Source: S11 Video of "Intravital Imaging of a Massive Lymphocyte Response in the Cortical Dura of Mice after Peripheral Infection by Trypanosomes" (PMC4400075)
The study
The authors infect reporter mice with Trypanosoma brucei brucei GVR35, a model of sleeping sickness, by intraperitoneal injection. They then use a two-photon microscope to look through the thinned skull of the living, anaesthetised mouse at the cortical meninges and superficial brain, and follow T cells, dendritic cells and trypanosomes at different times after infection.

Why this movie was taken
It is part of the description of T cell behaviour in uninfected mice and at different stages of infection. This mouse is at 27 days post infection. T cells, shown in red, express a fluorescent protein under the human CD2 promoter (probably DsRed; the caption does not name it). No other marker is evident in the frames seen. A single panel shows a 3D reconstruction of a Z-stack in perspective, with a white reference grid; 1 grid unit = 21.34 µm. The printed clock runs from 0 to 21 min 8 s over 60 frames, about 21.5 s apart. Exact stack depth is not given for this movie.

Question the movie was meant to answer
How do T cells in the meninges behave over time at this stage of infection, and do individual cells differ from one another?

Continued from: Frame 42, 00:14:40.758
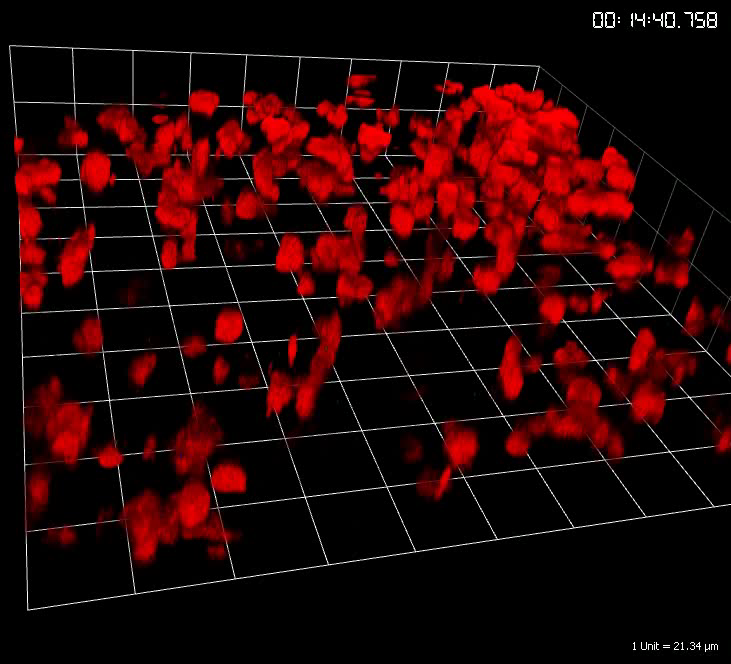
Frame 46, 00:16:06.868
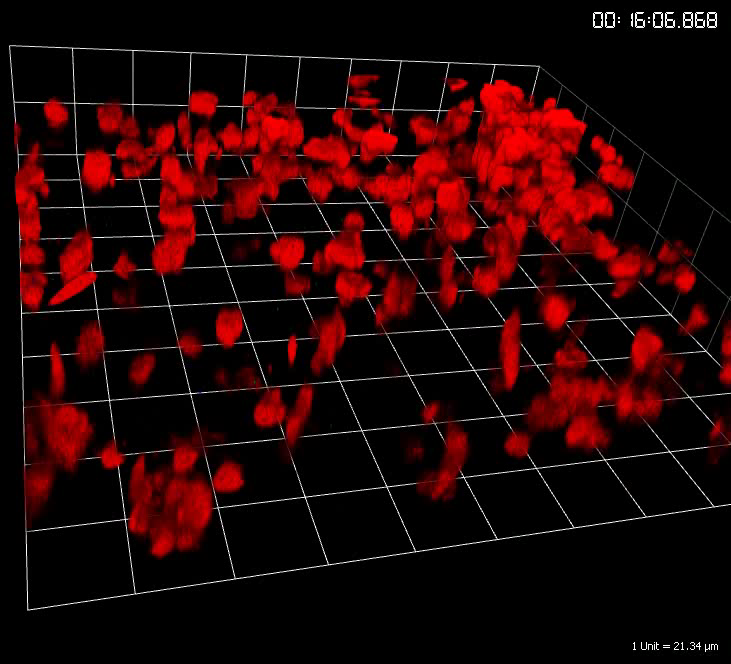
The T cells are regrouping in the foreground while looser contacts break elsewhere. Several bodies draw together from about 15:02 around a rounded foreground cell that has held its place since the start, and form a compact group nearly one grid unit across by 15:45, still there at 16:06. A shared antigen-presenting cell or adhesive site could draw them in, but the earlier rosette, in a different clump, lasted only about a minute, so this one need not be stable. The nearby branched arch also collapses into a broad mass, so it was not a lasting track.

The end-to-end pair parts again by 15:23, its lower cell thinning as it separates, and the slanted column near the dense aggregate resolves into two cells. The slender upright cell turns once more, stretching to over 20 µm as its front moves off about 8 µm ahead of its rear. A flat, slanted body about 20 µm long appears beside an oval cell only at 16:06, probably a fast-moving cell caught in few slices.

The thin flattened cell stays put past sixteen minutes. The aggregate's outer flank loosens, but the aggregate persists.

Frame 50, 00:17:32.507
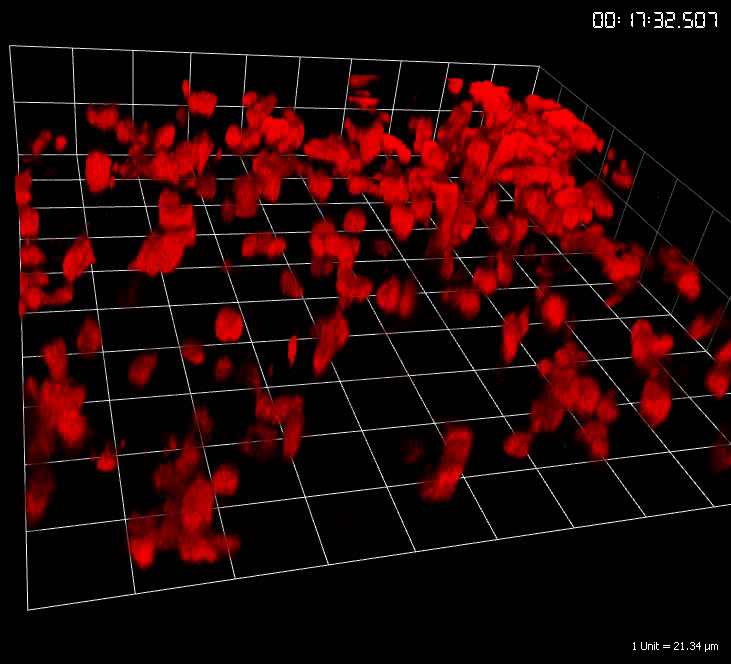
The T cells are again trading one group for another, and the compact foreground group has not lasted. Its side body rounds up and pulls away by 16:49, lobes spread along its foot, and by 17:32 it is an open, branched assembly. The rounded cell in it keeps its place while the others shift, so this was probably a brief gathering around one anchored cell rather than a stable cluster.

The flat, slanted body seen at 16:06 is gone by 16:28. A small lobed cell near the same spot then shifts stepwise to the neighbouring edge group and joins it; it may be the same cell slowed down, or another. Beside the oval cell, a small body becomes full-sized at 16:28, widens towards the next clump and fuses with its outline by 17:11, probably by moving through depth and crawling in. Two foreground neighbours also bridge at their tops by 17:11.

The slender upright cell shortens as its rear catches up by about 10 µm, so its stretch did become migration, along the same track as before. The thin flattened cell is still held past seventeen minutes. The aggregate persists, but many of its cells now look drawn out into arched shapes, suggesting reorganisation beyond its margin.

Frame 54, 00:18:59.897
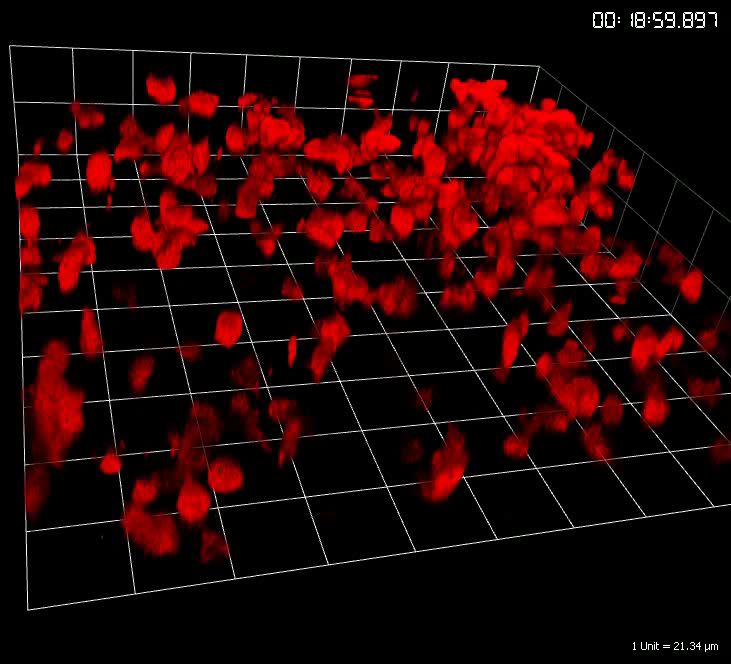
The T cells are breaking up several groups into individual cells while a few stay anchored. In mid-field, a chain parts by 18:38, when its upper member draws up into a compact body and leaves a gap above the rest. Nearby, a bulky slanted clump opens over about a minute into three lobes, as if cells packed together were crawling apart. The open foreground assembly also resolves into distinct rounded cells, so it too was a loose association. Against that trend, cells along the near edge gather into a tall column.

At the far border, a small body appears by 18:15 and grows almost in place to full size by 18:59, probably a T cell entering the imaged volume. Two flat, slanted streaks, the longer about 30 µm, appear only at 18:15. They lie beside the same oval cell as the streak of 16:06 and nearly parallel to it, and a small flat body appears there at 17:54. Crawling at about 9 µm a minute would cover only some 3 µm between time points, so cells carried along one vessel probably fit better, though none is labelled.

The thin flattened cell is still held near nineteen minutes. The aggregate's arched shapes give way to a compact, lobed mass, so last interval's reorganisation was not dispersal.

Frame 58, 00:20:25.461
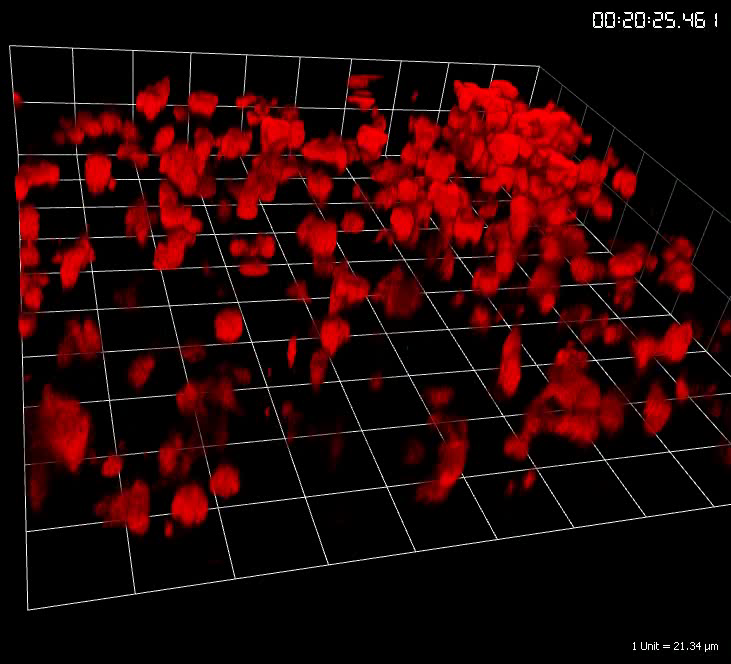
The T cells are loosening along the near margin of the dense aggregate while re-forming groups elsewhere. A broad band at that margin breaks into separate bodies by 20:25, and beside it an upright column about one grid unit tall stands out from 19:42. Its cells are probably polarising and crawling apart, although the aggregate persists.

In the near group beside the slender upright cell, rounded cells draw together by 19:42 and then spread into a branched arch, so the earlier dispersal was reversible. The tall near-edge column packs down over about 40 s into a compact mass. In the mid-field end-to-end pair, the upper cell rounds up as the lower one separates again, another brief contact.

Above an elongated foreground cell, a faint body brightens almost in place by 19:42, probably by moving through depth. The slender upright cell lengthens and slides some 7 µm back the other way, its fourth such run, while the thin flattened cell is held past twenty minutes, so differences between individual bodies have lasted almost the whole recording.

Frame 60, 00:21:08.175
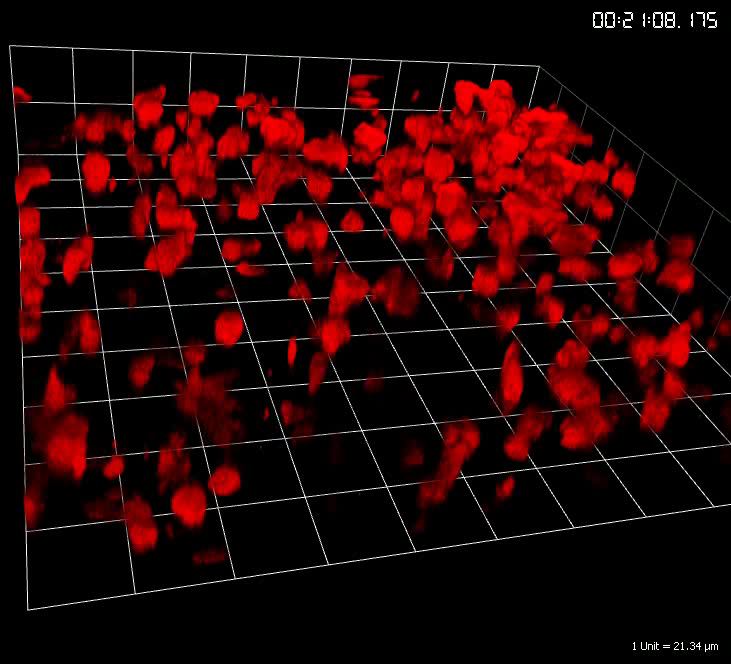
The T cells end the recording as they began, exchanging contacts around anchored neighbours. The branched arch beside the slender upright cell opens at 20:46, and by 21:08 one arm is a separate body and the rest a stacked group, so this association too lasted only a minute or two. Just behind, a rounded cell comes clear of a clump by 20:46, then lengthens as if polarising.

The upright column at the dense aggregate's near margin blends into a broad mass by 21:08, so its cells probably rejoined the edge, although overlap in depth could look similar. A notch also opens along the aggregate's top, but the aggregate persists. An elongated foreground cell draws out to over 20 µm, perhaps as two cells in file.

Individual T cells do differ, in at least three ways. At least a dozen full-sized bodies, and the thin flattened one, have kept to within 1 to 2 µm for over 20 minutes. The slender upright cell has shuttled about 15 µm up and down one narrow track, returning about every 5.4 minutes, so it is confined but not arrested. Others crawl, part and regroup nearby. Without a label for antigen-presenting cells, collagen or vessels, this movie cannot say what holds or confines them.

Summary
At 27 days of infection the meninges hold a heavy T cell infiltrate, well over a hundred reporter-positive bodies in a volume roughly 210 µm wide and 40 µm deep. Three behaviours coexist. At least a dozen full-sized cells keep to within 1 to 2 µm for the full 21:08. Others reshape and shift by about 10 µm within a minute, consistent with amoeboid crawling, and repeatedly make and lose apparent contacts. One slender upright cell does neither: it shuttles about 15 µm along its own axis, turning near 1:45, 4:40, 7:10, 10:00, 12:00, 15:00 and 17:10.

Gatherings are brief. A foreground rosette forms by 3:56 and loosens by about 5:00; another group collects around a stationary rounded cell by 15:45 and opens by about 17:30. Overlap in depth may mimic some joining. A dense aggregate at one far corner persists throughout, yet broadens by about 15% by 7:09 and a fifth by 11:26 before shrinking back, and its internal pattern is largely replaced within about four minutes. Outside it, the area covered by T cells falls about 15% by the end, although stationary cells dim by only a few percent, so cells probably leave or pack more tightly.

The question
The movie answers the second part well: individual T cells differ, and the differences last. Stationary cells sit beside crawling ones throughout, so tissue drift cannot explain the movement. Local shifts are clearest at 1:04–2:08, grouping at 3:56–5:00 and 15:45–17:32, and the shuttling cell at any stage. Behaviour also changes within a cell: the rounded cell near the thin body tapers at 9:39 and rounds again without leaving its place. The thin body is only about 3 µm across, so it may be a fragment and is weaker evidence of retention.

What stays open is the share of moving cells and their long paths, since crowding and 21.5 s sampling break identities. Standing still is not peculiar to infection: in the companion recording of an uninfected mouse, one T cell moves and two stay put. The obvious difference is density. Nor does the movie show why cells stop; a companion at 25 days shows a T cell in contact with a dendritic cell throughout 20 minutes, so antigen-presenting cells are one candidate.

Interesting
1. One T cell shuttles along a fixed path about every 5.4 minutes, nearly four cycles, at roughly 5 to 10 µm per minute, near the 4 to 5 µm per minute reported for T helper cells in another meningeal inflammation (PMC10151683). Neighbours do not share the rhythm. The motion is clear; its direction in three dimensions is less so, because a single viewpoint cannot separate depth from one oblique path. It may be confined in a gap between collagen fibres or along a small vessel. Collagen and vessel signals with a longer recording would test this.

2. The aggregate keeps its place but not its arrangement. Its centre loses its pattern almost as fast as its edge, whereas looser cells at the same distance keep theirs. It may therefore be a busy meeting site rather than a fixed core, perhaps an early version of the lymphoid aggregates described in infected meninges at day 30 (PMC10723712). Persistence is clear; turnover is moderately supported, since overlapping cells cannot be followed singly. Photoconverting cells, with stromal and antigen-presenting cell labels, would measure exchange.

3. Flat bodies recur beside one oval cell, at 10:22, 16:06, 17:54 and 18:15. The longest are about 20 and 30 µm and nearly parallel, too long for crawling cells, so they may be T cells carried along a vessel there. The shared site and direction are clear, the vessel is a guess. Intravascular dextran and faster single-plane imaging would test it.

